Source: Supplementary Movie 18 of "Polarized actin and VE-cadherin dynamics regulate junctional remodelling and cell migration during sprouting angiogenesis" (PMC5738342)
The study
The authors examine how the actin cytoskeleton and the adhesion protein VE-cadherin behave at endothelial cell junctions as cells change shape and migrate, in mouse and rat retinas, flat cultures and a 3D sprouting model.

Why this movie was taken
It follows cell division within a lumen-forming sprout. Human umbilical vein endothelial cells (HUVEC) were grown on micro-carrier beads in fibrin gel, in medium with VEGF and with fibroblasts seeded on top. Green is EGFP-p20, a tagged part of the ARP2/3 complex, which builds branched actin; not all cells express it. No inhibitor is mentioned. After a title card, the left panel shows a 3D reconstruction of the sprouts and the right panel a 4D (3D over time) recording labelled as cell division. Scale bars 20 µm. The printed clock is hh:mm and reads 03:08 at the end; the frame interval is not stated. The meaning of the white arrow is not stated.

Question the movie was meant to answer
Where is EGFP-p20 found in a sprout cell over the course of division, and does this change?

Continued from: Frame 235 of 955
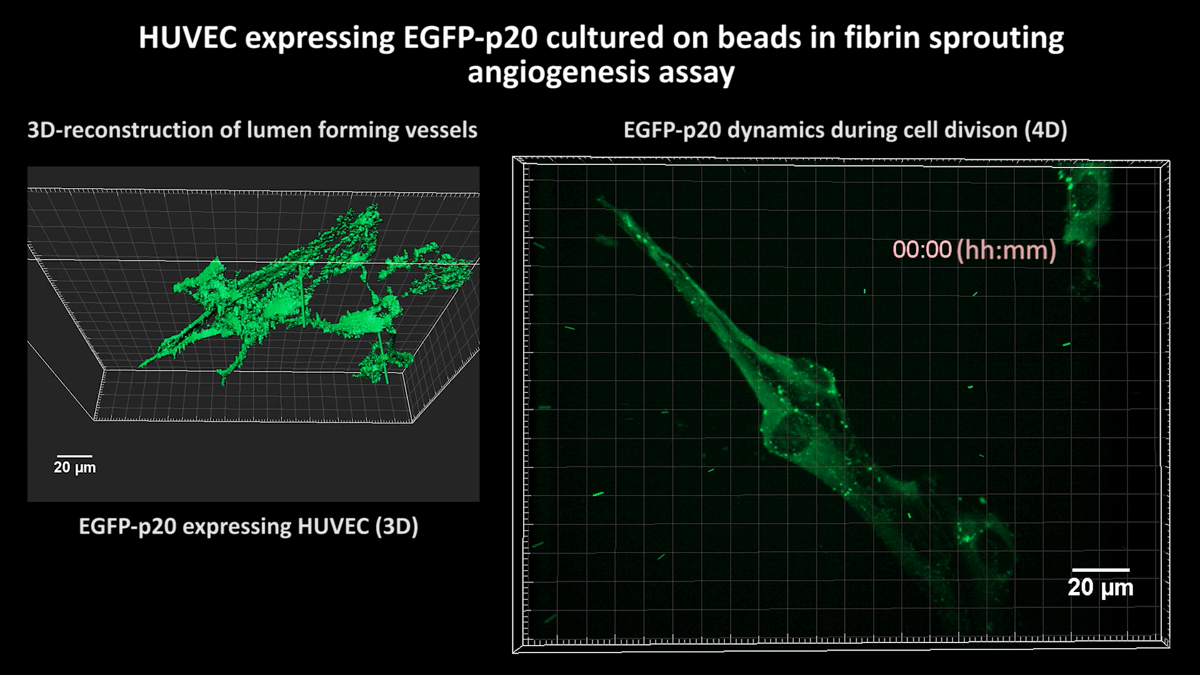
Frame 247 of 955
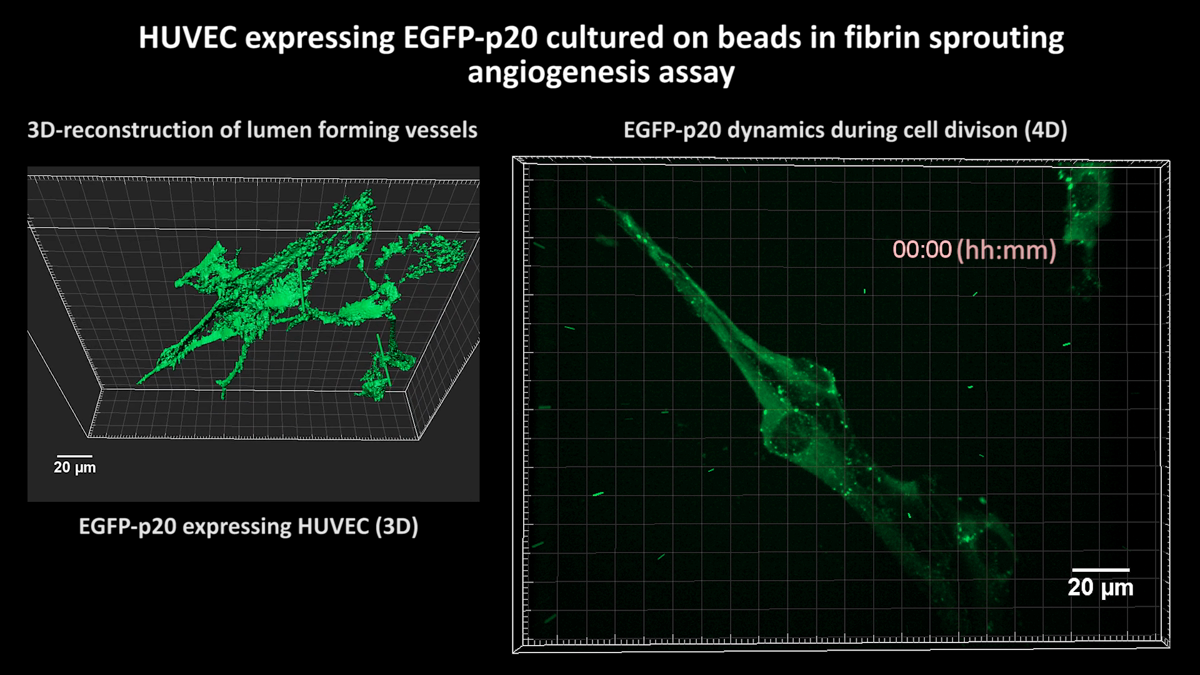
The sprout is still at its interphase baseline: the clock reads 00:00, EGFP-p20 remains diffuse with puncta, and no cell has rounded up.

As the view tilts further, the bowl-shaped mass keeps both of its links, the fine thread to the perforated strand and the arm to the mid-sprout cell mass. Contacts that persist as the angle changes are more likely to be real processes, probably cells holding on to neighbours across the gel. The space they frame is now more open, with no labelled wall across it. This makes it look more like a gap in a cell network than a tube, although very thin or unlabelled cells could still close it.

I linked the ragged cluster to the bowl-shaped mass mainly through the upright spike, but that spike now stands clear of the mass, while a separate patchy strand descends from the mass toward the cluster and may be a cell process.

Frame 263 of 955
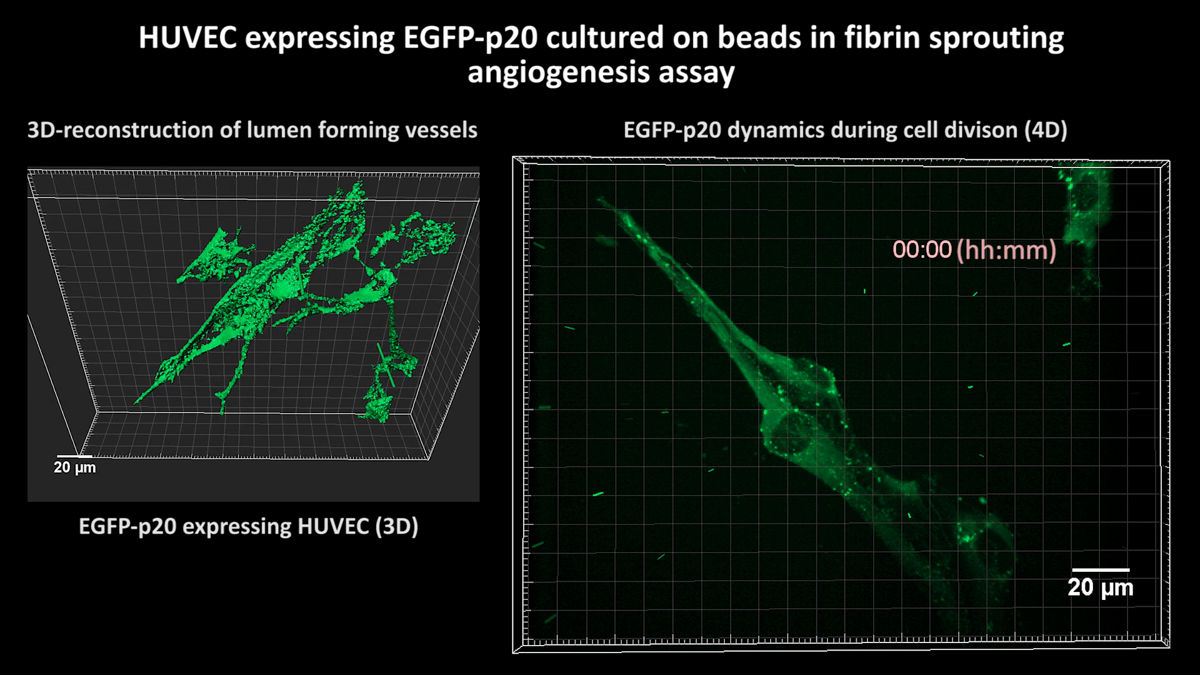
The sprout is still at its interphase baseline: the clock reads 00:00, EGFP-p20 remains diffuse with puncta, and no cell has rounded up.

As the view tilts further, the bowl-shaped mass looks less like a curved wall and more like an elongated cell body with several processes. Its arm reaches the mid-sprout mass, the fine thread still meets the perforated strand, and the patchy strand now runs more clearly down to the ragged cluster. This favours a branching cell, or several cells in contact, spanning the fibrin. It weakens my earlier reading of the mass as one side of a lumen, although unlabelled cells could still complete a tube.

A triangular piece that had seemed joined to the main strand now stands clear of it. It is probably part of another labelled cell at a different depth, with any connection running through unlabelled or very thin cytoplasm.

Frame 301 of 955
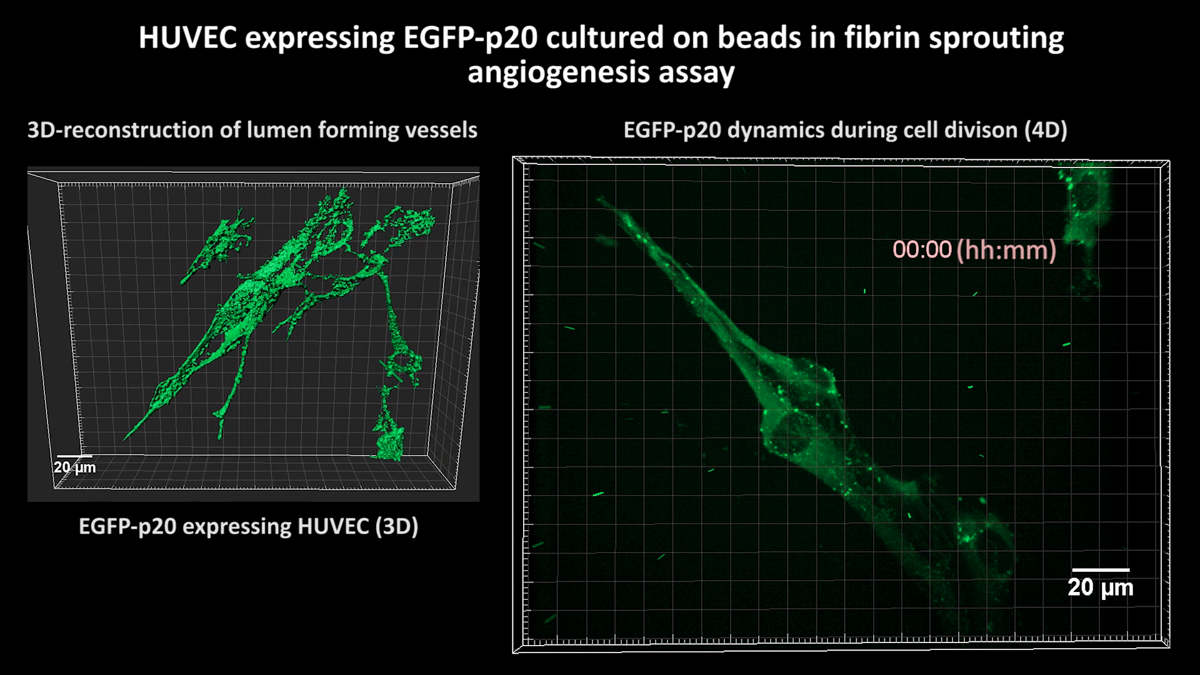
The sprout is still at its interphase baseline: the clock reads 00:00, EGFP-p20 remains diffuse with puncta, and no cell has rounded up.

The reconstruction has turned almost face-on, which shows the sideways layout of the cells best. The hooked process proves to be a slender branch tens of micrometres long with a small forked end. It probably explores or grips the fibrin, as endothelial protrusions do in other gels. The arm from the bowl-shaped mass seems to divide: a thin strand still meets the mid-sprout mass, but its lower part now ends in free prongs beside the sprout, so I overstated how firmly the whole arm joins it. The ragged cluster separates into a ring-like part and a dense end patch, joined by a beaded thread, which may be a thin cell process or a patchily detected cell.

The perforated strand frames several openings, but face-on they cannot distinguish lumen from dim or unlabelled cytoplasm.

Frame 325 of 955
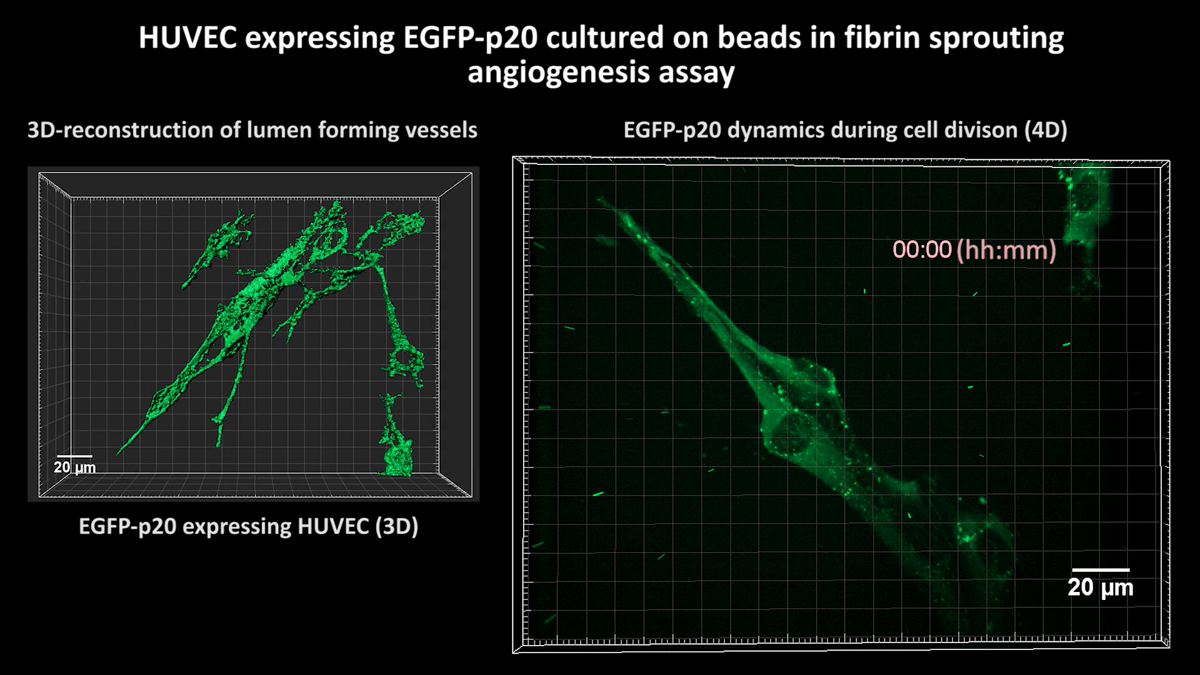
The sprout is still at its interphase baseline: the clock reads 00:00, EGFP-p20 remains diffuse with puncta, and no cell has rounded up.

The reconstruction has now turned fully face-on, and the cell outlines barely change. The strand descending from the bowl-shaped mass runs without an obvious break into the ring-like part, so together they may be one elongated cell, with a stalk of about 50 µm and a cell body whose hole is the dim nucleus. The beaded thread from the dense end patch stops just short of that ring, so I was too firm in saying it joins the two; the patch may be a separate cell, or the link may be too thin or dim to detect.

The largest opening in the perforated strand is also roughly nucleus-sized. It could therefore be another EGFP-p20-poor nucleus, which gives a further reason not to count it as lumen.

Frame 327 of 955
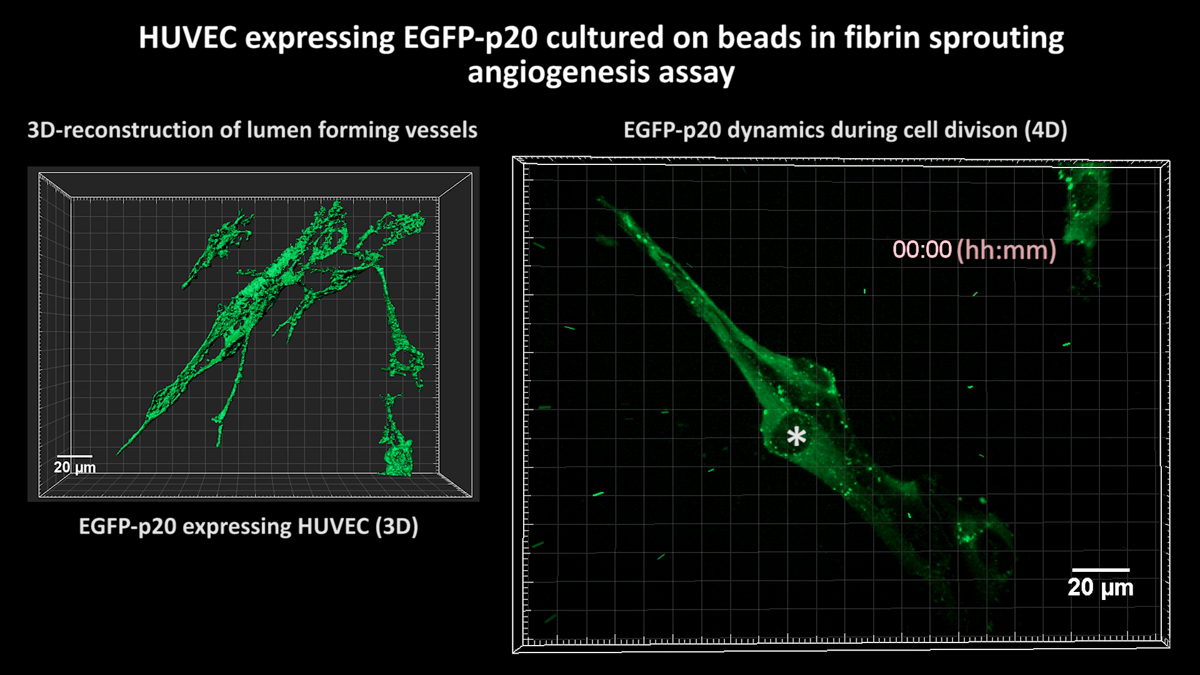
The sprout has not changed: the clock still reads 00:00, and EGFP-p20 keeps its diffuse and punctate pattern. An asterisk now marks the dim round area in the main cell body, probably to single out the cell that will divide, although its meaning is not stated.

This area is about 15 µm across and sharply bounded, with cytoplasm and puncta around it, which supports reading it as an interphase nucleus with an intact envelope. Such clear exclusion also hints that much of the tagged p20 sits in the large ARP2/3 complex, since the free fusion protein, at roughly 47 kDa, would probably leak in more easily. The nucleus therefore gives a useful marker for mitosis: when the envelope breaks down, the dim area should fill with cytoplasmic reporter. The cell is still broad around it and drawn out into its long process, so no mitotic rounding is visible yet.

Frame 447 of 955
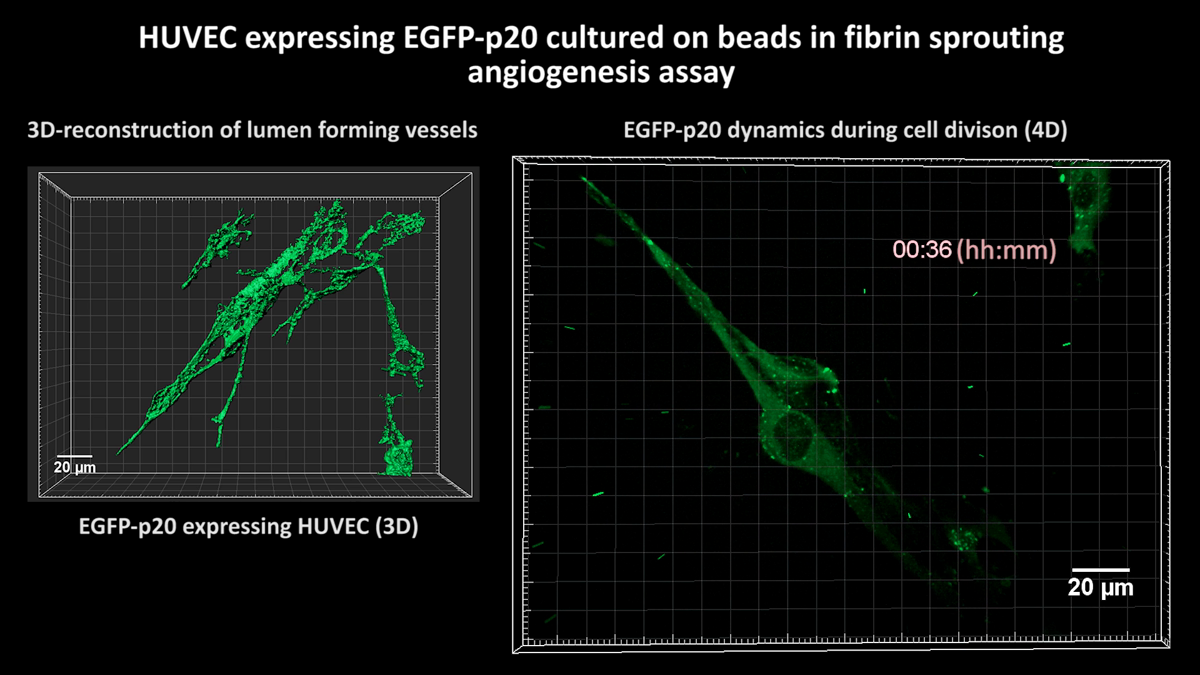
The marked cell is still in interphase or, at most, early prophase after 36 minutes, but it is already changing shape. Its nucleus still holds only about half the EGFP-p20 signal of the cytoplasm, so the envelope has probably not broken down. Puncta thin out in its cell body, to about half their starting signal by the end of the interval, while the clusters of the second cell lose only about a seventh. The loss therefore belongs mainly to the marked cell, and it would fit early mitotic reorganisation of endosomes or actin.

The cell also draws in. The broad, EGFP-p20-rich part of the long process recedes by roughly 12 µm, and the extension on the opposite side narrows from about 7 to 4 µm. Over the same time a fine thread at the end of the process lengthens by about 10 µm, so part of the process, perhaps the second cell's strand, goes on advancing through the fibrin. Near the opposite extension, a short lateral projection fades within about 12 minutes, probably retracting or leaving focus. The second cell repeatedly shows EGFP-p20 clusters at its blunt end, facing the gap. They could be local branched-actin sites at a contact, although the junction is unlabelled, or clustered vesicles.

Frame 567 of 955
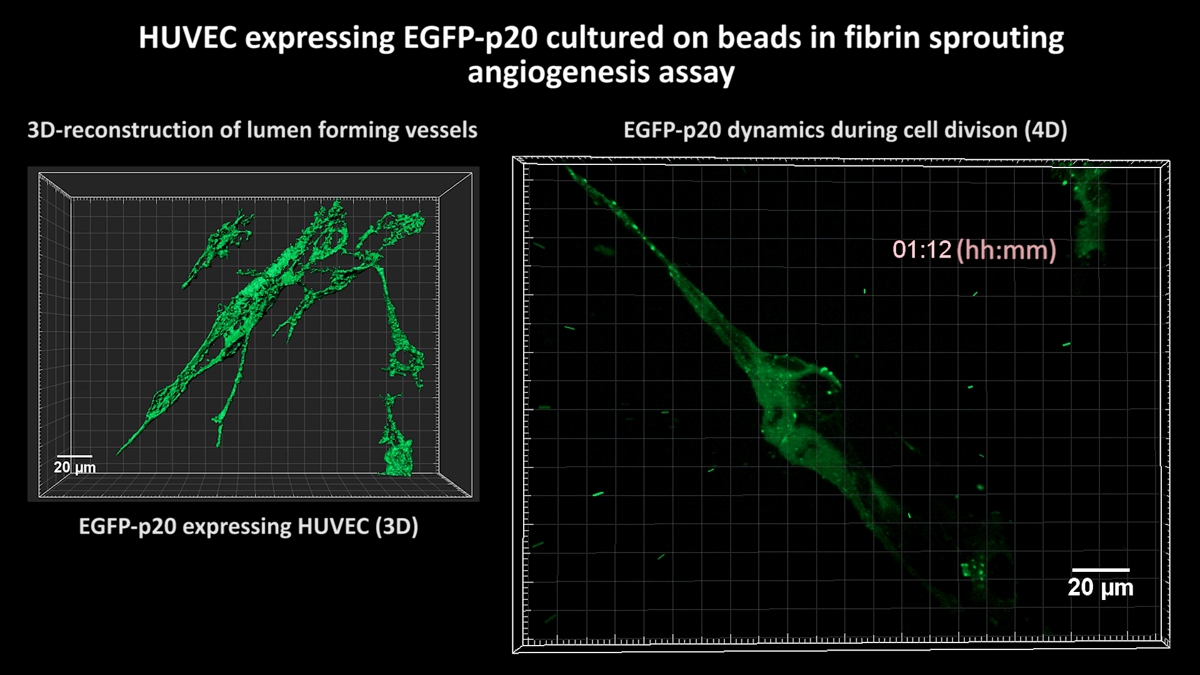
The marked cell goes through mitosis and cleaves. Its nucleus still excludes EGFP-p20 at 00:45, though its interior has turned patchy since 00:39, as condensing chromosomes could make it. By 00:48 the reporter fills it evenly, so the envelope has broken down and cytoplasmic ARP2/3 has mixed in. A dim bar appears across the cell body from about 00:57 and is clear by 01:00, probably the metaphase plate, where packed chromosomes exclude the reporter. By 01:06 two bars have parted along the sprout axis (anaphase). At 01:09 a deep cleft almost separates two rounded daughters, and by 01:12 they lie pressed against each other again.

From 00:48, EGFP-p20 is mostly smooth in the cell body without clear cortical enrichment, and its puncta signal drops to less than half. The second cell's clusters keep their strength, so the loss is specific to the dividing cell. At 01:12 puncta gather at the cleft, possibly new branched actin where the daughters meet, or vesicles; formin and myosin probably drive the furrow. In dividing HeLa cells too, Arp3 is not enriched in the early furrow and comes to the membranes facing the bridge, and to vesicle-like structures, only late (PMC2527559).

The cell never becomes a sphere, but it does round partly: the broad part of the long process recedes by roughly another 15 µm and the opposite arm thins to about 1-2 µm while reaching out to a small foot. These threads would keep the cell anchored and could help align the spindle with the sprout.

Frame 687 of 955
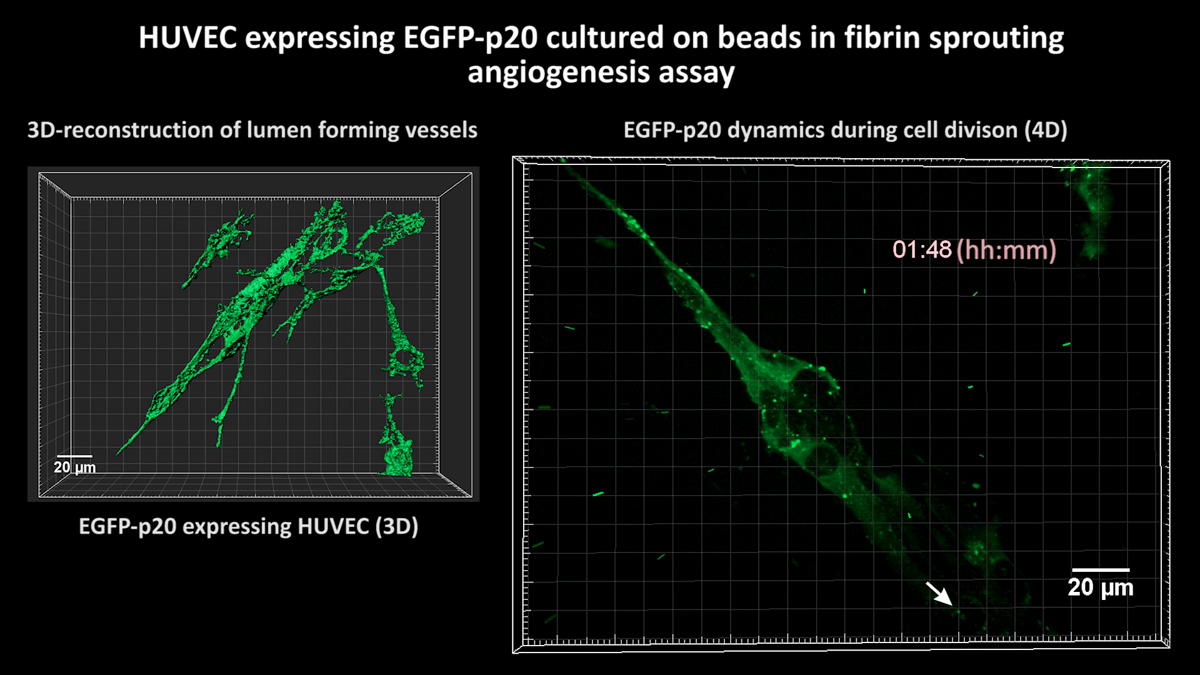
The sprout cell has cleaved, and its daughters return toward interphase while staying in contact. EGFP-p20 concentrates at their shared interface, where an arrowhead marks a short line from 01:18. The line is sharpest at about 01:24 and then breaks into separate puncta, but the local puncta signal stays near its maximum to 01:48 with no comparable rise in the second cell. Branched actin may be assembling where the two new membranes meet, perhaps helping a new junction form; in dividing zebrafish sprout cells, actin does accumulate at the division plane as a new junction forms (PMC4610218). Vesicles near the intercellular bridge remain possible. Bright puncta alone do not prove branching, since EGFP-p20 puncta persist in a companion sprout recording from this study after the ARP2/3 inhibitor CK666.

By about 01:30 the daughter away from the long process shows a round area excluding EGFP-p20, so its nuclear envelope has probably reformed; the other daughter's is narrow and takes longer to become distinct. The first daughter's thinned arm widens again, with a brief burst of puncta along it at 01:18-01:21, and small spots at its far end spread outward. The arrow follows them by roughly 9 µm between 01:30 and 01:48, which probably marks an ARP2/3-supported front respreading along the sprout.

The space beside the second cell is now a domed area under that cell's rim, about 25 µm across, which is wide for a nucleus. Faint EGFP-p20 fills it well above the level of the gel, so thin cytoplasm probably spans it.

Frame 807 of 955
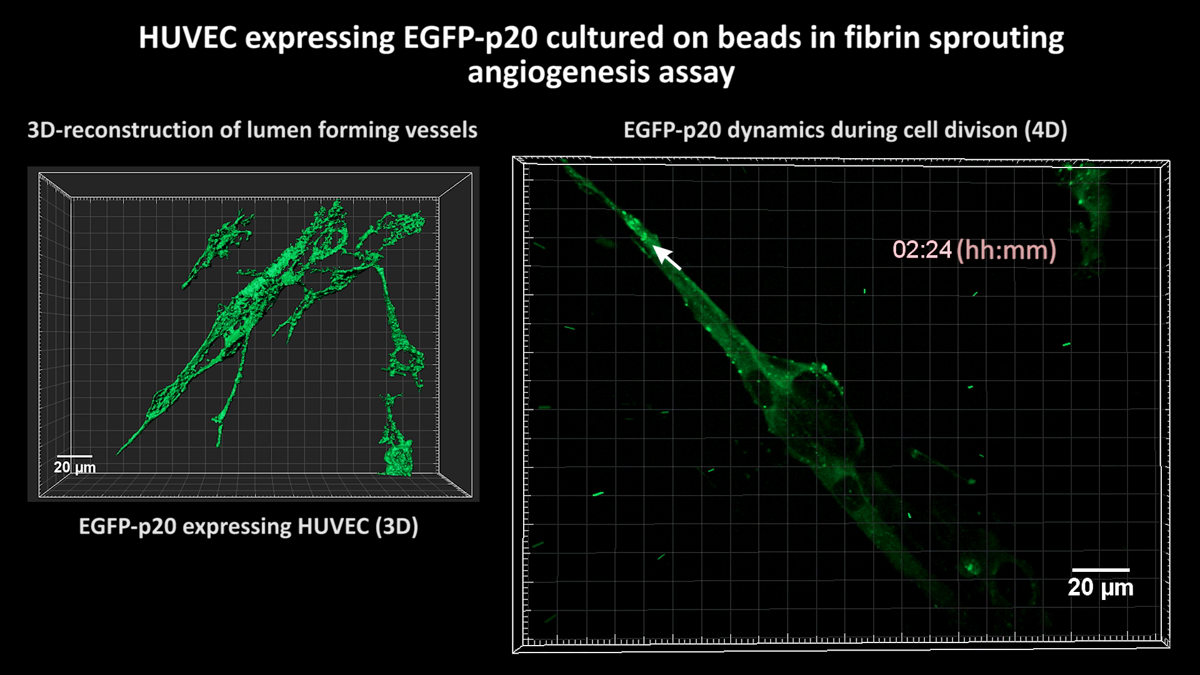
The two daughters now spread apart along the sprout while remaining in contact, and EGFP-p20 enrichment shifts from their shared interface toward an outer end. Puncta near the interface stay strong to about 02:00, halve by about 02:09 and are weak by 02:24, while the second cell's clusters do not weaken, so this is a local loss and not bleaching. A transient burst of actin assembly, or vesicle traffic near the old bridge, may be ending. The puncta trail the nucleus of the daughter away from the long process as it moves roughly 15 µm outward, so some may be vesicles inside that daughter. Its sister's probable nucleus drifts the other way.

The widened, punctate part of the long process advances by very roughly 15-20 µm, and the arrow marks it from about 02:09. The same part drew back while the cell was in mitosis, which supports reading it as the second daughter's respreading front, although overlap with the neighbouring cell hides its true edge.

The space beside the second cell reaches about 30 µm and gains a thin labelled rim. Faint reporter still fills it, which favours a hollow or a flattened sheet covered by thin cytoplasm over bare fibrin, but this does not establish a lumen. Outside it, a thin strand of about 25 µm with bright ends comes into view from 01:51, probably a process of a dimly labelled cell.

